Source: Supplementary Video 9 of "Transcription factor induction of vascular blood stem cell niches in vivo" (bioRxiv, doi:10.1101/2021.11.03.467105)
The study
The authors look for the transcription factors that control gene expression in endothelial cells of the caudal haematopoietic tissue (CHT), a vascular niche in the embryonic tail that houses haematopoietic stem and progenitor cells (HSPCs). They overexpress candidate factors in living embryos and test the effects on vessels and HSPCs.

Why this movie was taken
It follows HSPCs over time in a 72 hpf embryo injected at the one-cell stage with ETV2, SOX7 and Nr2f2 plasmids under the ubiquitous ubi promoter. Left panel: merge of mrc1a 1.3kb:GFP (green, a reporter for CHT endothelial cells) and runx1:mCherry (magenta, a nuclear-localised HSPC marker). Right panel: runx1:mCherry alone, in greyscale. The red arrow marks a vessel outside the CHT that expresses the GFP reporter; the outlined arrowhead marks HSPCs in the CHT. Frames are 2 min apart, for about 2.6 h. Scale bar 50 µm.

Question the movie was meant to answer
What do runx1:mCherry+ cells at the marked vessel do over time?

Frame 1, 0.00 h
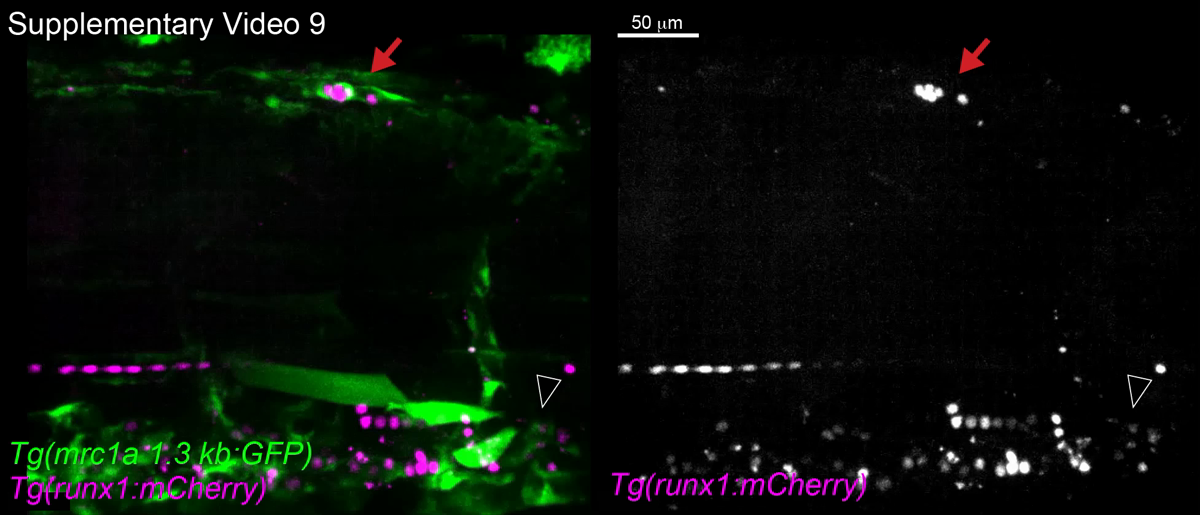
This is the tail of a 72 hpf zebrafish embryo, when HSPCs born in the dorsal aorta normally travel in the blood and lodge in the CHT, the ventral venous plexus. There they proliferate for several days before moving on to the thymus and kidney [PMC13370947], and lodged HSPCs can sit in pockets formed by several endothelial cells [PMC9391045]. The mosaic ETV2, SOX7 and Nr2f2 plasmids test whether an endothelial regulator, a SoxF factor and a venous-fate factor can together give vessels elsewhere this niche identity, and whether HSPCs then treat them as niche.

The CHT looks occupied: many runx1:mCherry+ nuclei sit among mrc1a:GFP+ endothelium. GFP also appears outside it, in an intersegmental vessel and in a dorsal vessel, probably the dorsal longitudinal anastomotic vessel. Large GFP+ cells with slanted ends look like muscle fibres, probably off-target reporter expression.

At the marked dorsal vessel, GFP+ endothelium curves around at least four tightly packed runx1+ nuclei, like a niche pocket, and another nucleus lies just outside it. This fits HSPC lodgement, but one frame cannot separate residence from cells in transit, local division or a flow blockage. The evenly spaced row of nuclei above the CHT may be one or a few circulating cells caught repeatedly in successive optical planes, so it should not be counted as resident HSPCs.

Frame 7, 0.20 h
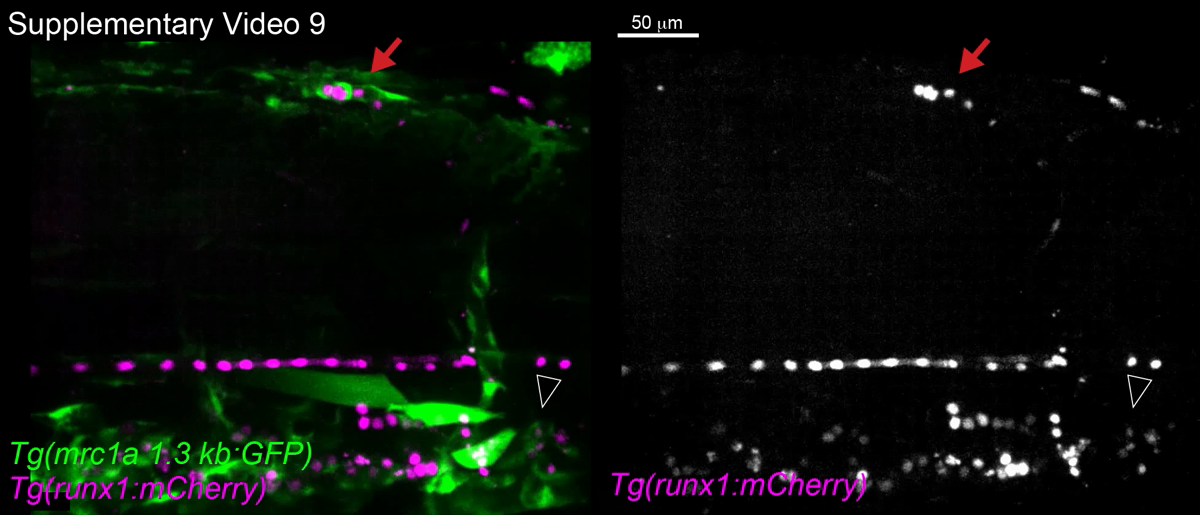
Blood flow carries some runx1+ cells through in moments, while the group at the marked vessel stays for the full 12 minutes. The row above the CHT vanishes, returns with different spacing, vanishes again and then fills much of the vessel's length, so it reports cells in transit, probably in the dorsal aorta. Fast cells also leave brief streaks in intersegmental vessels and in the dorsal vessel; at 0.03 h one passes just dorsal to the marked group. Flow nearby argues against complete stasis, though a local dead end remains possible.

One HSPC leaves the endothelial pocket without leaving the vessel. Its runx1+ nucleus overlaps the GFP+ wall at 0.07-0.10 h and sits clear of it, between the pocket and the outer neighbour, from 0.14 h, while the packed group shrinks by about one nucleus. That continuous path makes a new arrival unlikely. Retention with small local movements resembles lodged HSPCs, and most CHT nuclei likewise keep their places. Above the CHT, near the arrowhead, a second nucleus appears at 0.14 h about 14 µm from a stationary one and stays. It arrives already separate within one 2-minute step, so arrest from the flow is likelier than division.

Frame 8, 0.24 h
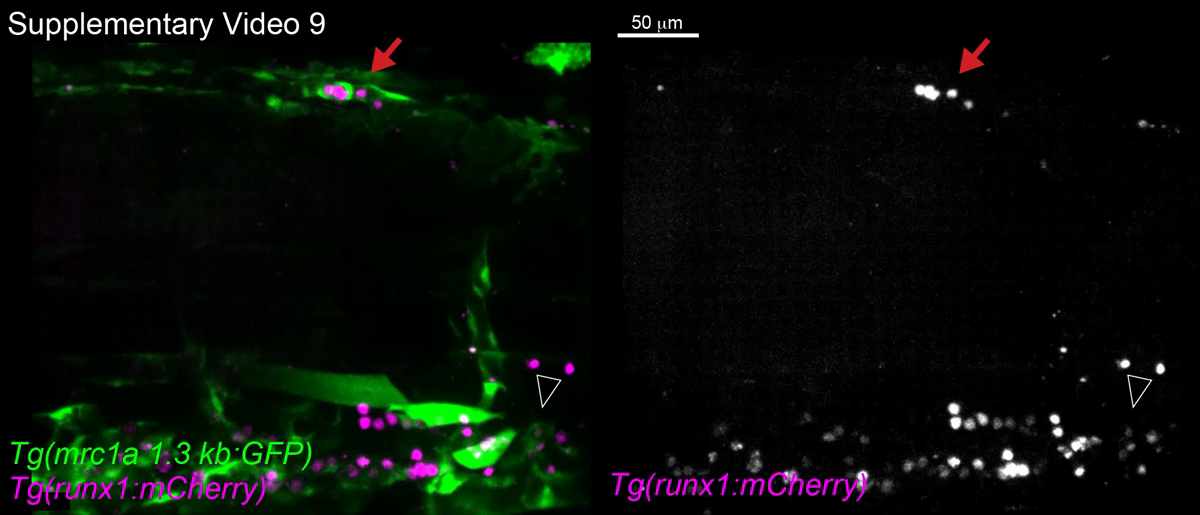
The two kinds of runx1+ cell behaviour separate clearly in this interval: cells in the blood are gone within one frame, while cells held against endothelium remain. The row along the probable dorsal aorta disappears completely, as do the streaks in the intersegmental and dorsal vessels. At the marked GFP+ vessel, the packed nuclei, the loosened one beside them and its neighbour all keep their order and nearly their positions. They are therefore not simply passing with the flow, and something, probably adhesion or a local trap, is holding them.

The two nuclei near the arrowhead, at about the level of the aorta, have moved apart from roughly 15 to 22 µm. If these are the same two cells, they are probably creeping slowly along the vessel wall. The second one appeared already well separated from the first, so independent arrival remains likelier than division. Most CHT nuclei hold their places, with small shifts in the cluster nearest the arrowhead.

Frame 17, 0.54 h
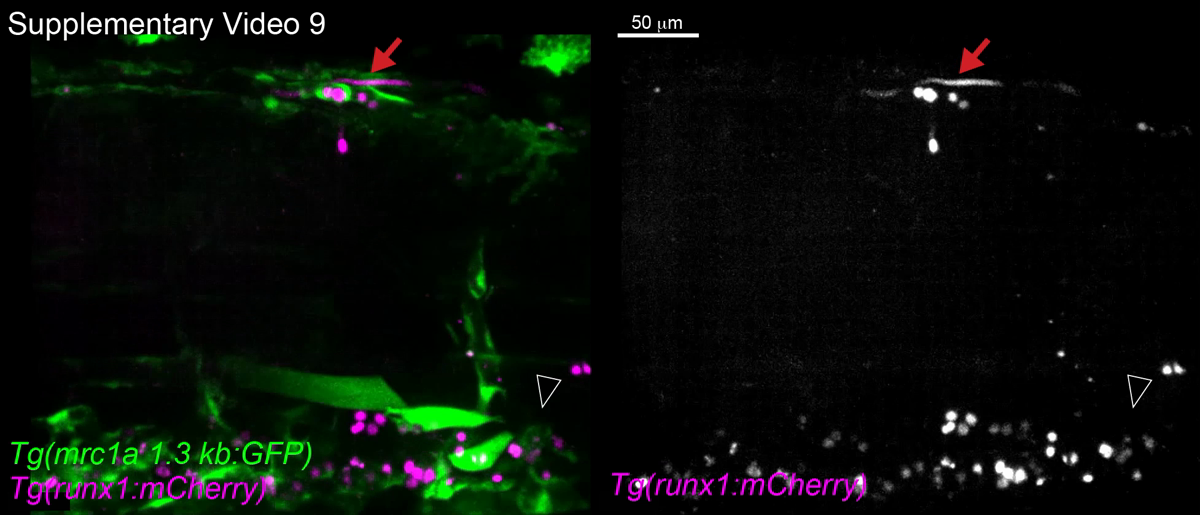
The HSPCs at the marked vessel stay put while blood carries others past them, which makes whole-vessel stasis there unlikely. The packed runx1+ nuclei and the two beside them all remain, those two now closer together. Meanwhile fast cells streak along the dorsal vessel at 0.41 h and again at 0.54 h, right alongside the group. This favours retention, probably by adhesion to GFP+ endothelium, though a side pocket sheltered from flow remains possible.

At 0.54 h another HSPC appears about 30 µm ventral to the group, with a faint trail toward it, probably in an intersegmental vessel. The held nuclei are all accounted for, so it has not obviously left the group, but one frame cannot say whether it is arriving, passing or pausing.

The pair near the arrowhead comes back together between 0.27 and 0.34 h as the trailing cell catches up, then stays together. Its earlier separation was therefore temporary, consistent with intermittent wall contact. In the CHT, most HSPCs remain but clusters loosen and reshuffle, so lodgement there is dynamic.

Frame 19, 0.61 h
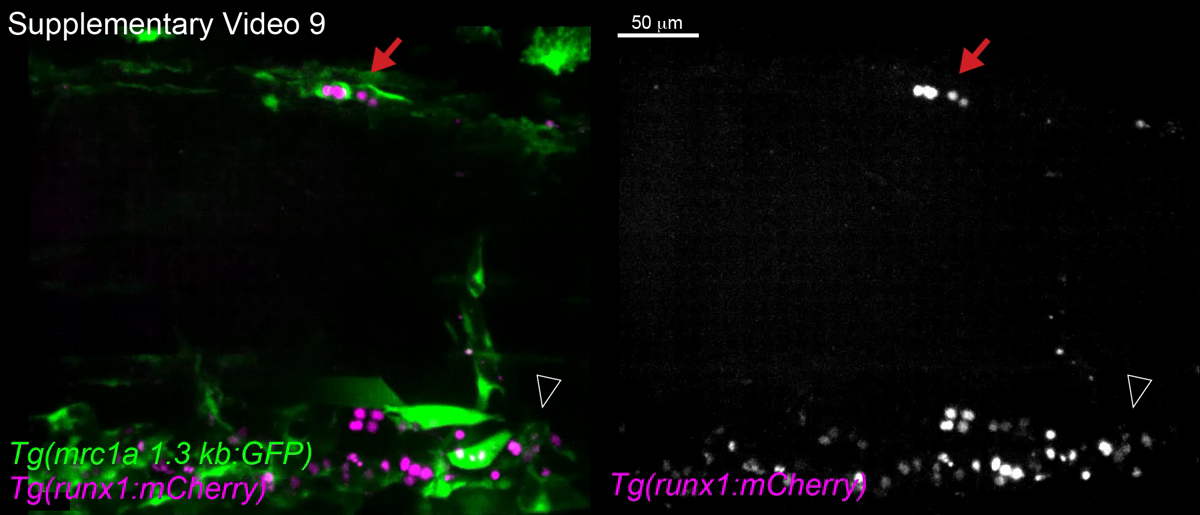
Turnover continues around the marked vessel while its own HSPCs stay lodged. By 0.57 h the streaking cells in the dorsal vessel and the HSPC ventral to the group are gone. The packed runx1+ nuclei and the two beside them keep their arrangement through 0.61 h with no obvious addition. The ventral cell therefore probably passed through or stopped only briefly, without visibly joining the group, so an HSPC can come close to this vessel without being captured.

The pair at about the level of the aorta also leaves its place between 0.54 and 0.57 h. It was still roughly 15-25 µm inside the view, so moving out within one frame is faster than its earlier creep and suggests that the wall lost its grip on both cells. A faint runx1+ nucleus now sits at the very border, so one of them may have been caught again just downstream or upstream.

The GFP+ intersegmental vessel holds only persistent specks smaller than HSPC nuclei, one bright in both channels and probably autofluorescent. Reporter expression alone therefore does not guarantee retention. CHT clusters change little.

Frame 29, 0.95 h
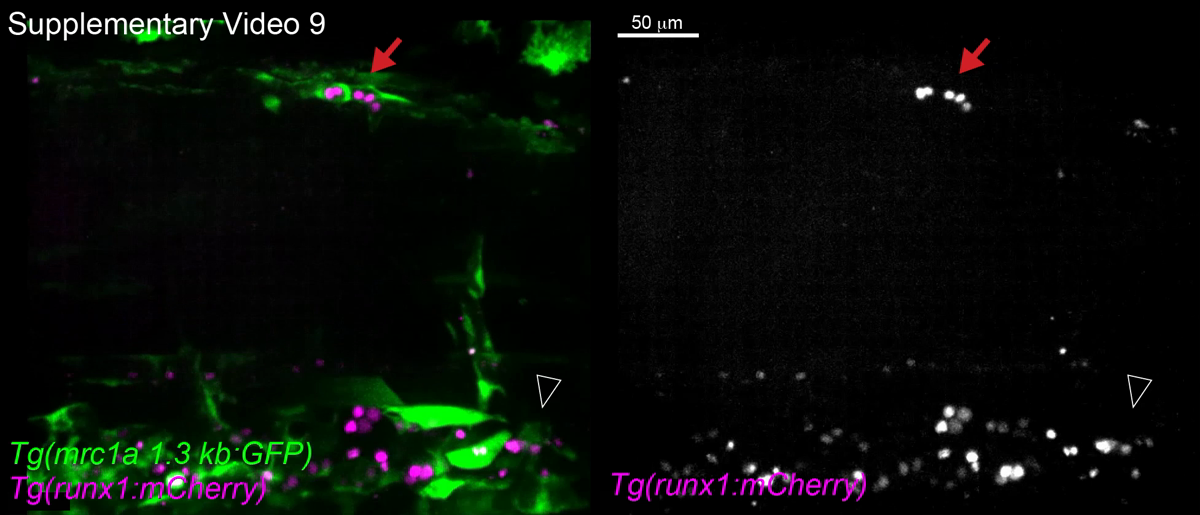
HSPCs now leave the endothelial pocket at the marked vessel one after another. At 0.64 h six runx1+ nuclei can be told apart, four in and against the GFP+ pocket and two outside; overlap hid one before, although a division inside the packed group cannot be excluded. One nucleus crosses the pocket's GFP+ wall at 0.64 h and is outside by 0.68 h; a second crosses at 0.74 h and is outside by 0.78 h. Two cells remain inside and four line up outside, and the outer four become three between 0.81 and 0.84 h, so one has probably been released. Each emerging nucleus is full-sized, unlike a fresh daughter. Three nuclei then stay outside through 0.95 h, and a fast cell streaks by at 0.71 h, so cells can creep out of the pocket and still hold on.

In the CHT foursome, two HSPCs probably enter mitosis together. By 0.84 h the two right-hand nuclei have spread and lost nearly half their peak signal, as expected when the nuclear envelope breaks down and nuclear mCherry spills into the cytoplasm. Their neighbours stay crisp, which argues against focus drift; no daughters are visible yet. Circulating cells reappear faintly along the probable aorta at 0.95 h.

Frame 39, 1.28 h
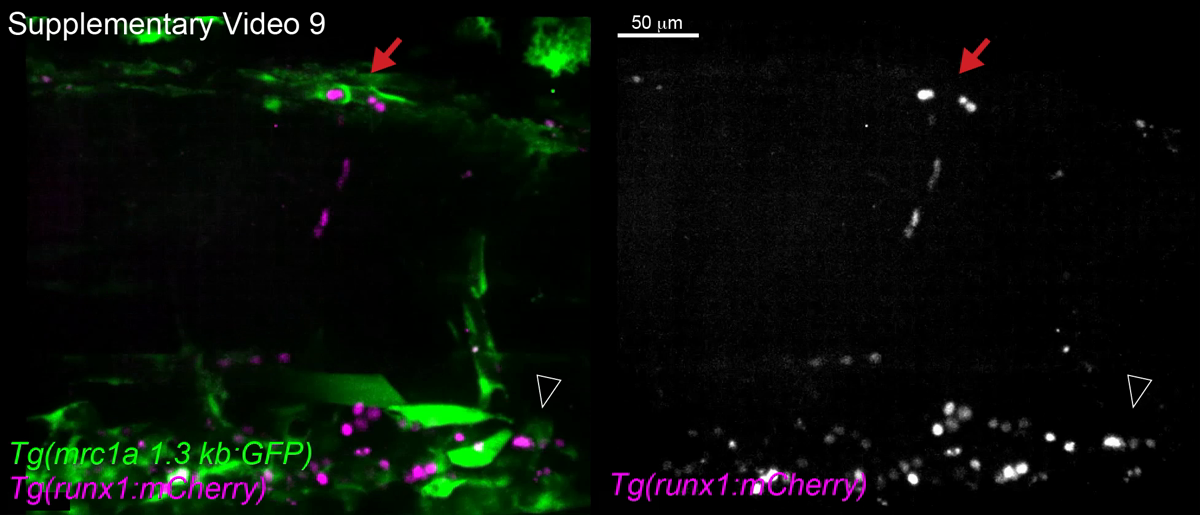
The marked vessel continues to hold HSPCs, but it loses another. The outer trio becomes a pair between 1.08 and 1.11 h and stays a pair through 1.28 h, while the two nuclei in the GFP+ pocket remain a compact unit of unchanged size. The missing cell was probably released into the flow: a return to the pocket would have enlarged that unit. At 1.28 h two runx1+ streaks line up just ventral to the group, in what is probably an intersegmental vessel lacking GFP. They appear about 10 minutes after the trio shrank, so they are more likely cells in transit, or one cell caught twice, than the missing HSPC leaving.

In the CHT foursome, the two swollen nuclei stay broad and dim for the whole interval while their neighbours stay crisp. At 1.05-1.08 h the upper one shows a brighter bar, perhaps chromosomes lining up with some mCherry attached. A long mitosis therefore remains the best reading, although neither cell has split by 1.28 h. A nucleus ventral to the foursome flattens into a bar by 1.01-1.05 h and looks lobed from 1.11 h. It was already irregular and lobed earlier, so a segmented or squeezing nucleus is likelier than division.

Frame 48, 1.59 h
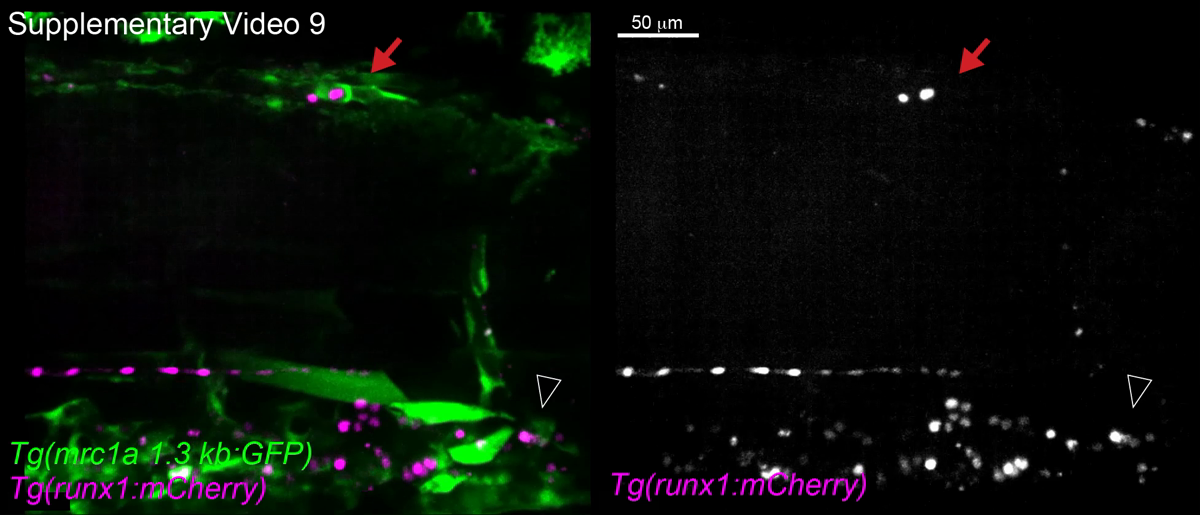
HSPCs divide in the CHT. The two cells of the foursome that had been broad and dim for about half an hour each split into two: the lower elongates at 1.35 h and is two nuclei by 1.38 h, and the upper elongates at 1.42 h and is two by 1.45 h. The four daughters condense to roughly 20 µm², against about 30 µm² before, so the foursome is now six. The earlier swelling was mitosis, and it shows how division looks with this nuclear reporter: dim and diffuse, then a split within minutes.

The marked vessel meanwhile loses and gains HSPCs. The outer pair drops to one runx1+ nucleus by 1.35 h and to none by 1.49 h, while the two in the pocket hold. At 1.42 h a fast cell streaks against the pocket, and a full-sized nucleus appears about 14 µm away on its opposite side, then stays through 1.59 h. It was probably caught from the flow, so lodgement here is reversible and the site is not a dead end.

The last outer cell may have been released: by 1.49 h a runx1+ nucleus settles about 165 µm away along the dorsal vessel, and another streaks through an intersegmental vessel. Neither can be matched to it.

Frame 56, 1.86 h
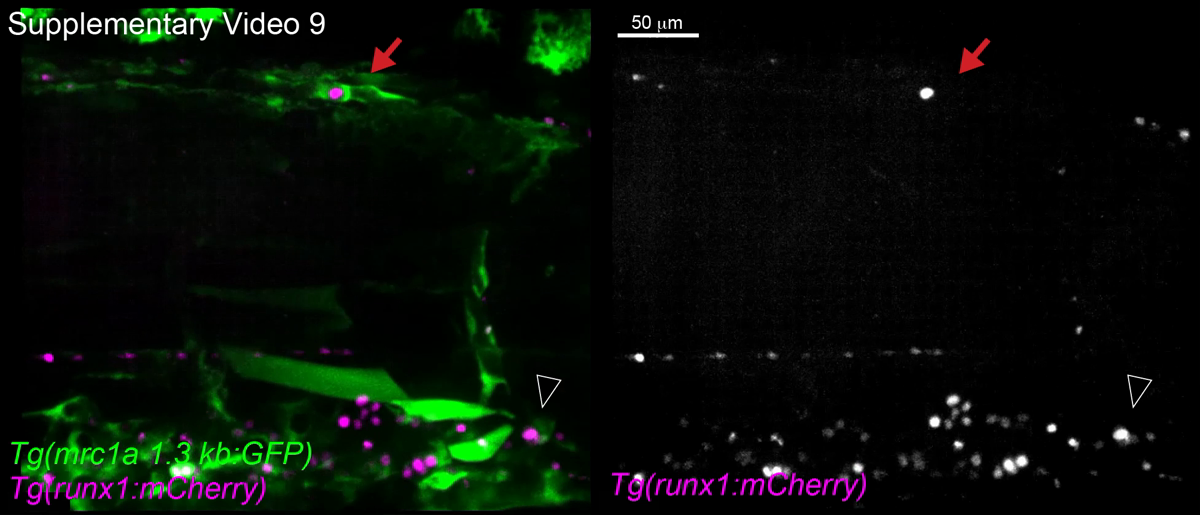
The marked vessel lets go of its most recent arrival, which shows how brief lodgement here can be. At 1.65 h fast cells streak along the dorsal vessel right past it and it still holds, but by 1.72 h it is gone, about 16 minutes after it appeared. In that frame a fast cell leaves a streak in an intersegmental vessel about 60 µm away, on the side where the nucleus sat. This could be the released HSPC draining ventrally, but another cell in transit would look the same.

The two HSPCs in the GFP+ pocket now show one nearly round outline. Its area has fallen only from about 50 to 45 µm², well above the 25-28 µm² of a single lodged nucleus, so one has probably slid behind the other rather than left. A small, dim runx1+ object, possibly an HSPC, creeps roughly 50 µm along the dorsal vessel toward the site from 1.69 h, far slower than blood-borne cells.

In the CHT, the four daughters stay beside their two undivided neighbours and sharpen, as expected when mCherry returns to re-formed nuclei. A bright nucleus ventral to them disappears between 1.69 and 1.72 h, and streaks in the ventral CHT at 1.76 and 1.82 h show flow continuing past lodged cells.

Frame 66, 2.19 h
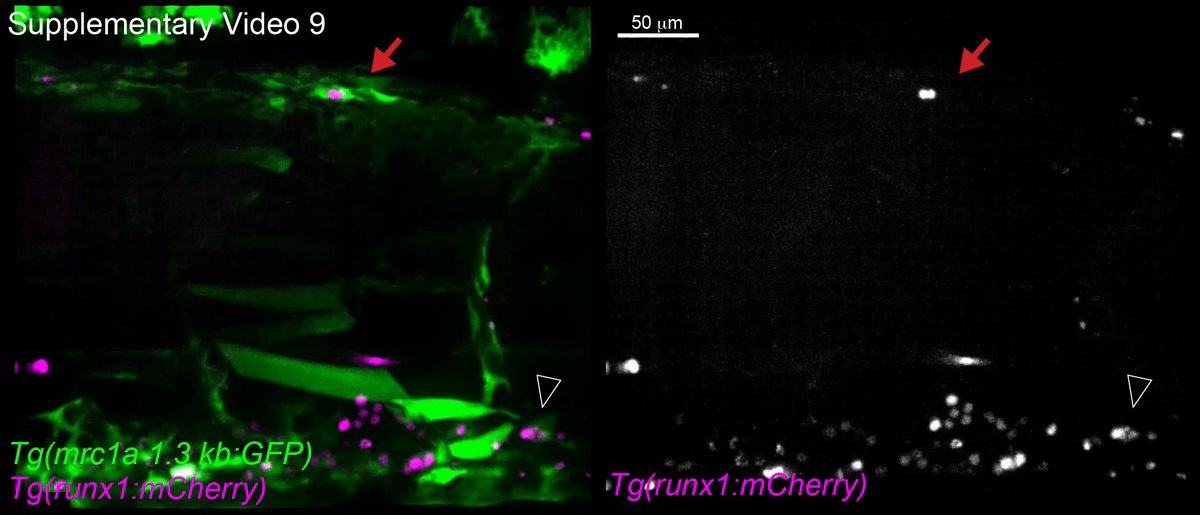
The marked vessel still holds HSPCs, and the round runx1+ outline in the GFP+ pocket resolves into two. It elongates by 2.03 h, then becomes two side-by-side nuclei by 2.09 h that remain through 2.19 h. Two overlapping residents sliding apart is the better explanation. The outline stays bright and is at its smallest just before it lengthens, whereas the CHT cells that divided first spread and dimmed for about half an hour and then split within minutes. Division is not excluded, because overlap and signal at the display limit could hide a diffuse stage. The GFP+ pocket also narrows slightly around the two nuclei.

Circulation continues around them. At 2.03 h one long curved track links the dorsal vessel, an intersegmental vessel with little GFP and the CHT, probably an HSPC draining ventrally. An elongated cell appears in the ventral CHT near its lower end at 2.09 h, though it may be different. The small, dim object stops about 85 µm short of the site at 1.89-1.92 h, drifts slightly back and fades by 2.19 h, so it is not captured. In the CHT, the four daughters and their two undivided neighbours stay together.

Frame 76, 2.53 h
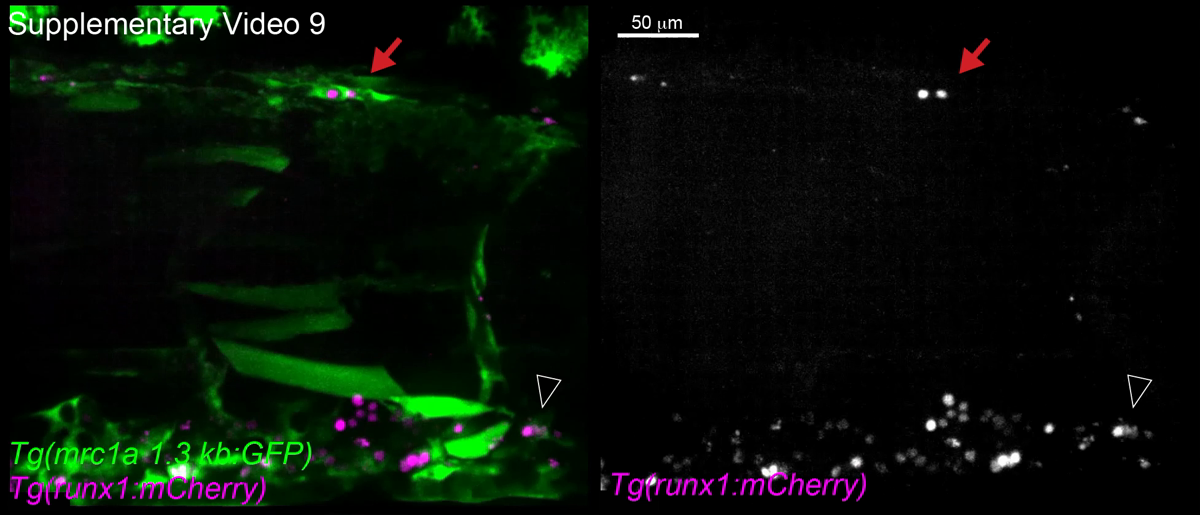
One of the two HSPCs at the marked vessel now crosses out of the endothelial pocket. The touching runx1+ nuclei show a clear gap by about 2.43 h and are roughly 11 µm apart by 2.53 h. One holds its place inside the GFP+ pocket, while the other overlaps the GFP+ wall at about 2.33-2.43 h and emerges on its far side toward the arrow, the route other cells took earlier. At well under 1 µm/min this is crawling, not flow. As it leaves, the pocket's GFP+ wall is lower, about 8 µm against 11 µm early on, so the endothelium may be closing around its remaining occupant.

The cell that settled far along the dorsal vessel at 1.49 h also starts to move. It creeps about 65 µm toward the site at roughly 4 µm/min, pauses from 2.43 to 2.50 h about 85 µm short, and is gone by 2.53 h. It probably detached or left the imaged depth without being captured. The CHT clusters mostly hold, including the four daughters.

Over 2.5 h, this vessel has held HSPCs continuously while individual cells came and went. That resembles niche lodgement, although the frames cannot exclude a sheltered pocket.

